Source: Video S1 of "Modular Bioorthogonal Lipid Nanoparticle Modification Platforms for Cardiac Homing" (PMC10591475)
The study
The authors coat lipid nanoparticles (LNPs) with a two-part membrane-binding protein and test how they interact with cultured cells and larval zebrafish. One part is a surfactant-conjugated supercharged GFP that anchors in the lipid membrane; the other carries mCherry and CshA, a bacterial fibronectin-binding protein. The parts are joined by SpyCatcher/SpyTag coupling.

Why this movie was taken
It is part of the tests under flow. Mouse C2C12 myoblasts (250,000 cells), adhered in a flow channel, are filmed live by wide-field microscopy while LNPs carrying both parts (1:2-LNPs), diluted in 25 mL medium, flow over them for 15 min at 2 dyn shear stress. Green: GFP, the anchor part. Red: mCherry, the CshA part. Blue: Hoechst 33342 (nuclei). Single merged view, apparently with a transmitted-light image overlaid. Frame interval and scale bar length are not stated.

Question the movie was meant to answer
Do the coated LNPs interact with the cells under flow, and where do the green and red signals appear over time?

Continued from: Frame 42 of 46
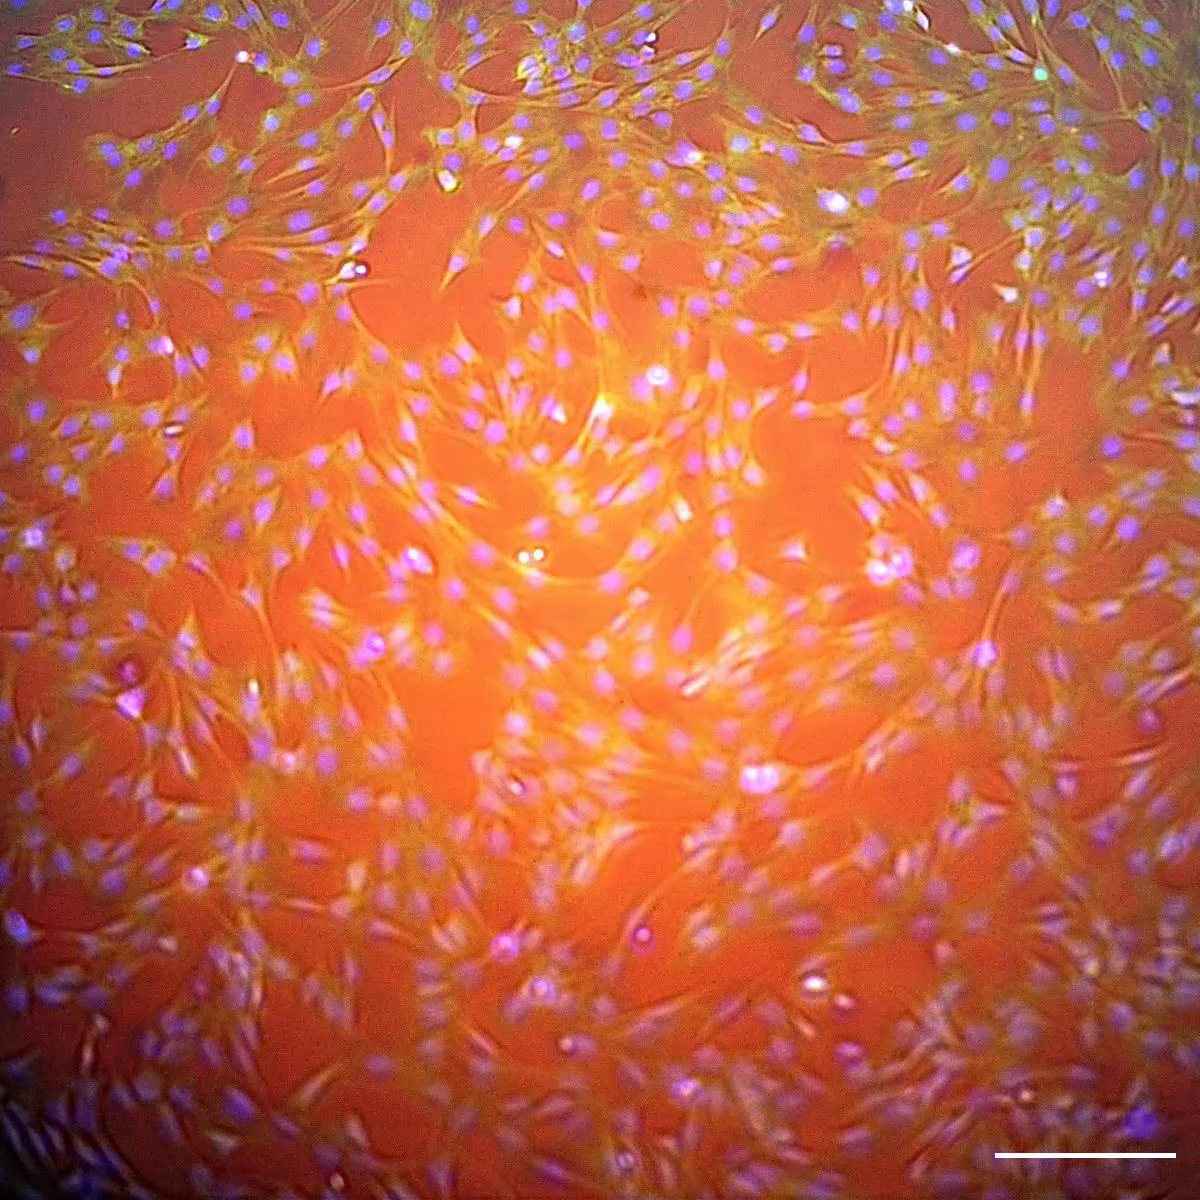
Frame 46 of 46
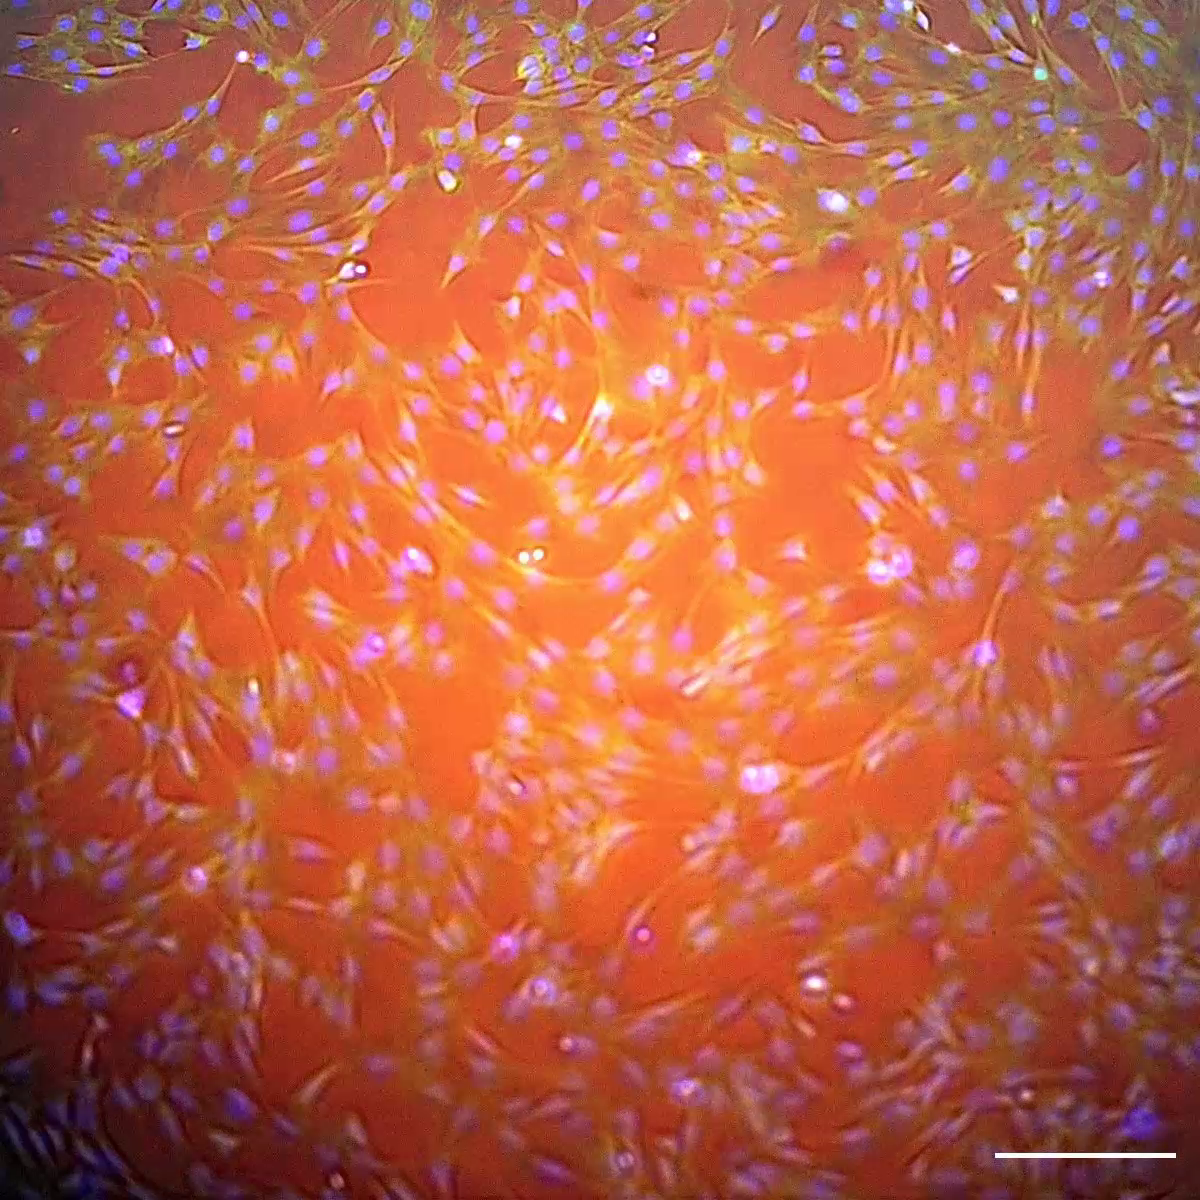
The myoblasts end the movie in the same quiet state: nuclei, tapered processes and gap margins keep their positions through frame 46, so the adhesions left after retraction still hold.

GFP eases again over gaps and cells, with mCherry dimming at the unsaturated edges. The cells' GFP excess over the gaps also shrinks slightly, adding to a slow decline of roughly 10–20% since frame 31. Because haze and cell signal weaken together while shapes and nuclei stay constant, bleaching or a slow imaging change is as likely as gradual loss of particles from the cells. Cell bodies and fine processes still show clear GFP, so the best reading remains a modest cell-associated pool that largely persists without visible growth, with some autofluorescence possible. No large clusters pass or settle, and the bright central pair stays attached.

mCherry never clearly traces the cells wherever it can be read, so this movie cannot show that CshA, rather than the cationic GFP, holds the particles, or whether any have been taken up. Washing out suspended particles would test retention more directly.

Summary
Lipid nanoparticles flow over C2C12 myoblasts that cling to their matrix under tension. Supercharged GFP anchors the particles' coat, and mCherry-linked CshA could grip fibronectin, so capture depends on contacts forming before shear carries particles past. The frame interval is not stated, so times are frame numbers.

In frame 1, GFP-bearing clusters streak past spread cells. Around frames 6–7, 18–19 and 22 they appear as discs, suggesting slower flow, but are later swept away, so these clusters were not firmly held. Beneath a fluctuating haze, the GFP excess of cells over neighbouring gaps grows by over a third from frame 1 to 18, more slowly after frame 13.

Between frames 20 and 21 many myoblasts abruptly narrow into spindles, while most nuclei stay near their places; at frame 22 the lower field loses focus. GFP then rises mostly as haze through frame 29. At frame 30 the haze drops over cells and gaps equally, leaving the cells' excess intact, and streaks become rare and faint. From frames 31 to 46 cell shape is stable and cell-associated GFP persists, slowly fading by roughly 10–20%.

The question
The movie answers this partly. When the haze at frame 19 falls back to its frame 1 level, cells show over a third more GFP above the gaps than at the start, and this excess does not change when the haze drops at frame 30. This supports particle interaction under flow, probably many particles below resolution. Autofluorescence sets an unknown baseline, and cell thickening and lost focus after frame 20 prevent measuring the later amount held.

mCherry is at the display ceiling over the whole field until frame 29, so its early distribution cannot be read. Where it falls below the ceiling later, it is a smooth haze with no more cell contrast than the transmitted-light overlay could give, so it does not show where CshA binds. The movie cannot separate CshA binding from cationic GFP sticking, or surface binding from uptake. Uncoated and single-part particles, with washout, are needed.

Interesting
First, the myoblasts retract within one frame step (20–21) yet stay attached. This could mean actomyosin contraction with partial adhesion loss, perhaps because CshA or cationic particles disturb matrix contacts. The shape change is seen in sharp focus, but the cause is uncertain, and a break in recording could make it look sudden. In a companion flow movie without visible streaks cells also seem to narrow, more gradually and as focus softens, so fresh particles may not be required. Particle-free flow, dark controls and blebbistatin would test this.

Second, large GFP bodies appear around flow slowdowns and then leave. They may be protein-bridged particle clusters or lipid droplets stirred up by flow changes. Their transience is clear, their identity is not. Particle sizing before and after pumping, with a lipid dye, would help.

Third, at frame 30 the haze vanishes but the cells' GFP does not. This could be medium poorer in particles sweeping in and exposing a bound pool, as a washout would, which fits the loss of streaks. A change of display black level would look much the same, and in a companion movie mCherry jumps strongly between adjacent frames, so confidence is moderate at best. Raw, unscaled channels and a pump log would decide, and would also show whether mCherry sits with the bound GFP.

